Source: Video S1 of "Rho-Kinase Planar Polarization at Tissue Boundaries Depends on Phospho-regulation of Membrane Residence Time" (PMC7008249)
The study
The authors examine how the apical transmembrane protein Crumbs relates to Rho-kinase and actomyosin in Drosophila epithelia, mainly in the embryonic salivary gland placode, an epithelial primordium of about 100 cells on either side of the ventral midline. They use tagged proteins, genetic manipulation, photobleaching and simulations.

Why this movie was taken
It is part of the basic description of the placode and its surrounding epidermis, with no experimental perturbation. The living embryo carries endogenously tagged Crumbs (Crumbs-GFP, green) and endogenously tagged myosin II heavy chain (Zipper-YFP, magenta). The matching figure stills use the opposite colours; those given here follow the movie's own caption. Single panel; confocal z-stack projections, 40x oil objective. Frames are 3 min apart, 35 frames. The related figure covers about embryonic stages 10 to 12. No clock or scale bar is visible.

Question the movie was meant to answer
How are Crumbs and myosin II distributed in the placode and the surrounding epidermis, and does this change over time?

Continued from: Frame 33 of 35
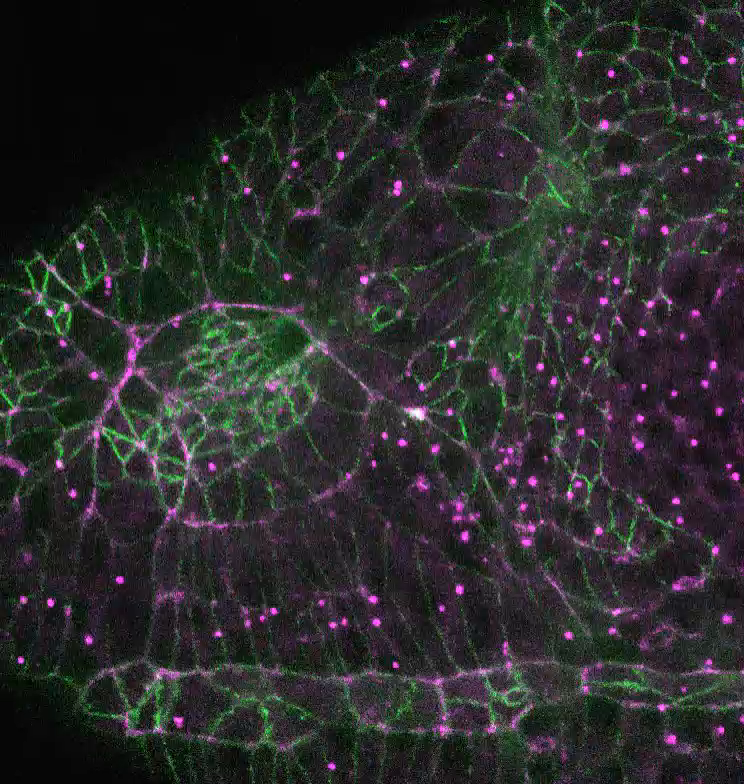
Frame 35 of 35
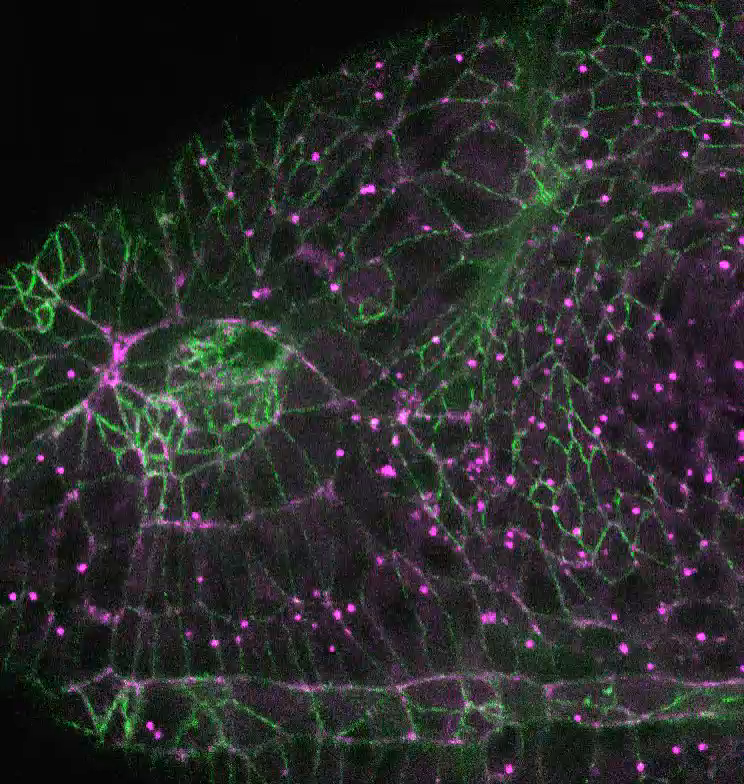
The placode's head-side boundary is contracting into a compact junctional hub. The oblique cable was still extended 3 minutes ago; in the last interval its myosin gathered into a thick knot at the dorsal corner, with junctions fanning out like a rosette. Cells probably shortened several linked junctions together, although some myosin may have shifted onto the inner branch and the outward line that now leave the knot. My frame 33 picture of one smooth cable carrying the load was therefore short-lived.

The dorsal arc stays Crumbs-poor over a more sharply bounded, Crumbs-lined hollow, the strongest evidence yet for a pit mouth, though projection cannot prove a lumen. The ventral arc remains broken. Behind the pit, the outward cable has fragmented, and its mixed spot has lost much of its Crumbs while keeping myosin.

In the posterior epidermis, a broad myosin bar condensed to a spot within 3 minutes, as a cytokinetic ring does. Overall, Crumbs–myosin complementarity recurs at the boundary as cables remodel, but is incomplete, and causation remains untested.

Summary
The placode internalises by combining local apical constriction with a shortening contractile boundary. At 0 min, its small, Crumbs-outlined apices already lay between long myosin cables, probably parasegment boundaries, which earlier work found retained beside the placode (PMC3562440). By 6 min the smallest apices crowded toward the posterior edge, and by 18 min a myosin line hooked around them. Apical-medial myosin probably helped to shrink these cells, but it was hard to resolve. At 27–30 min the focus was a round, rimmed patch; by 36 min the rim had become hazy.

From 42 to 54 min a myosin line lengthened across the dorsal edge and joined the two ends of the placode. The distance between its head-side and posterior corners fell by more than half during the movie, fastest between 27 and 57 min, although tilting contributes. Single cables meanwhile broke, switched junctions and reconnected within minutes. From about 57 min to the end, a smooth, myosin-poor patch without outlines persisted at the dorsal posterior corner, and by 102 min it was a sharply bounded, Crumbs-lined hollow. A pit mouth is likely, though projection cannot prove a lumen. The head-side boundary finally compacted into a myosin-rich hub. Smooth edges suggest shared tension, which was not measured.

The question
The movie answers this largely, for one embryo. Crumbs surrounds most placode apices and concentrates where they crowd at the pit. Myosin is enriched in multicellular cables, at many junctions and in apical spots. Along sampled boundary cables, the displayed Crumbs-to-myosin ratio is about 0.3–0.6, against about 0.9 on inner junctions early and 1.2–1.5 at the end. Crumbs on cables is reduced (mostly 60–90% of inner junctions) rather than absent, while short junctions meeting them are often Crumbs-rich (frames 5, 8 and 15).

The pattern changes. Junctional myosin falls by almost half across the field while boundary cables stay bright and Crumbs falls much less, so the contrast between cable and interior grows. The round myosin bodies keep their brightness, which argues against simple bleaching, although their saturation weakens this test. Complementarity is incomplete, with overlap near the pit (frames 11 and 15) and along some outward cables (frames 28 and 33); projection and the similar emission of GFP and YFP could add to it. Neither cause nor tension is shown.

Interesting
1. The boundary outlasts its cables. Junctions lost and regained myosin within 3–6 minutes (frames 6–15), so cells may keep boundary identity while load moves between paths. I am fairly sure of the rerouting, though focus changes contribute. Single-junction tracking and laser cuts, checking whether neighbouring paths then gain myosin, would test this.

2. Paired myosin cables flank a Crumbs-rich strip near the ventral midline, visible in part by frame 8 and along most of the embryo by frame 35, with elongated cells between it and the placode. The strip is probably mesectoderm, which similar cables under tension flank at earlier stages (PMC12951602), and earlier placode work linked the ring ventrally to a midline cable (PMC3562440). The two may stretch the cells between them. I am sure of the pattern, less so of the pull. Midline markers and cable ablation would help.

3. A second infolding lies in the epidermis behind the placode. A hazy band with converging outlines is visible from about frame 11 and moves with the tissue; by frame 35 it runs dorsal to ventral for longer than the placode itself, with a Crumbs-rich knot on it. This shape favours a segmental groove, which deepens from stage 12 (PMC5964650), over a round tracheal pit. I am moderately sure the surface folds there, but not of its identity. Optical cross-sections with Engrailed and Trachealess markers would distinguish them.

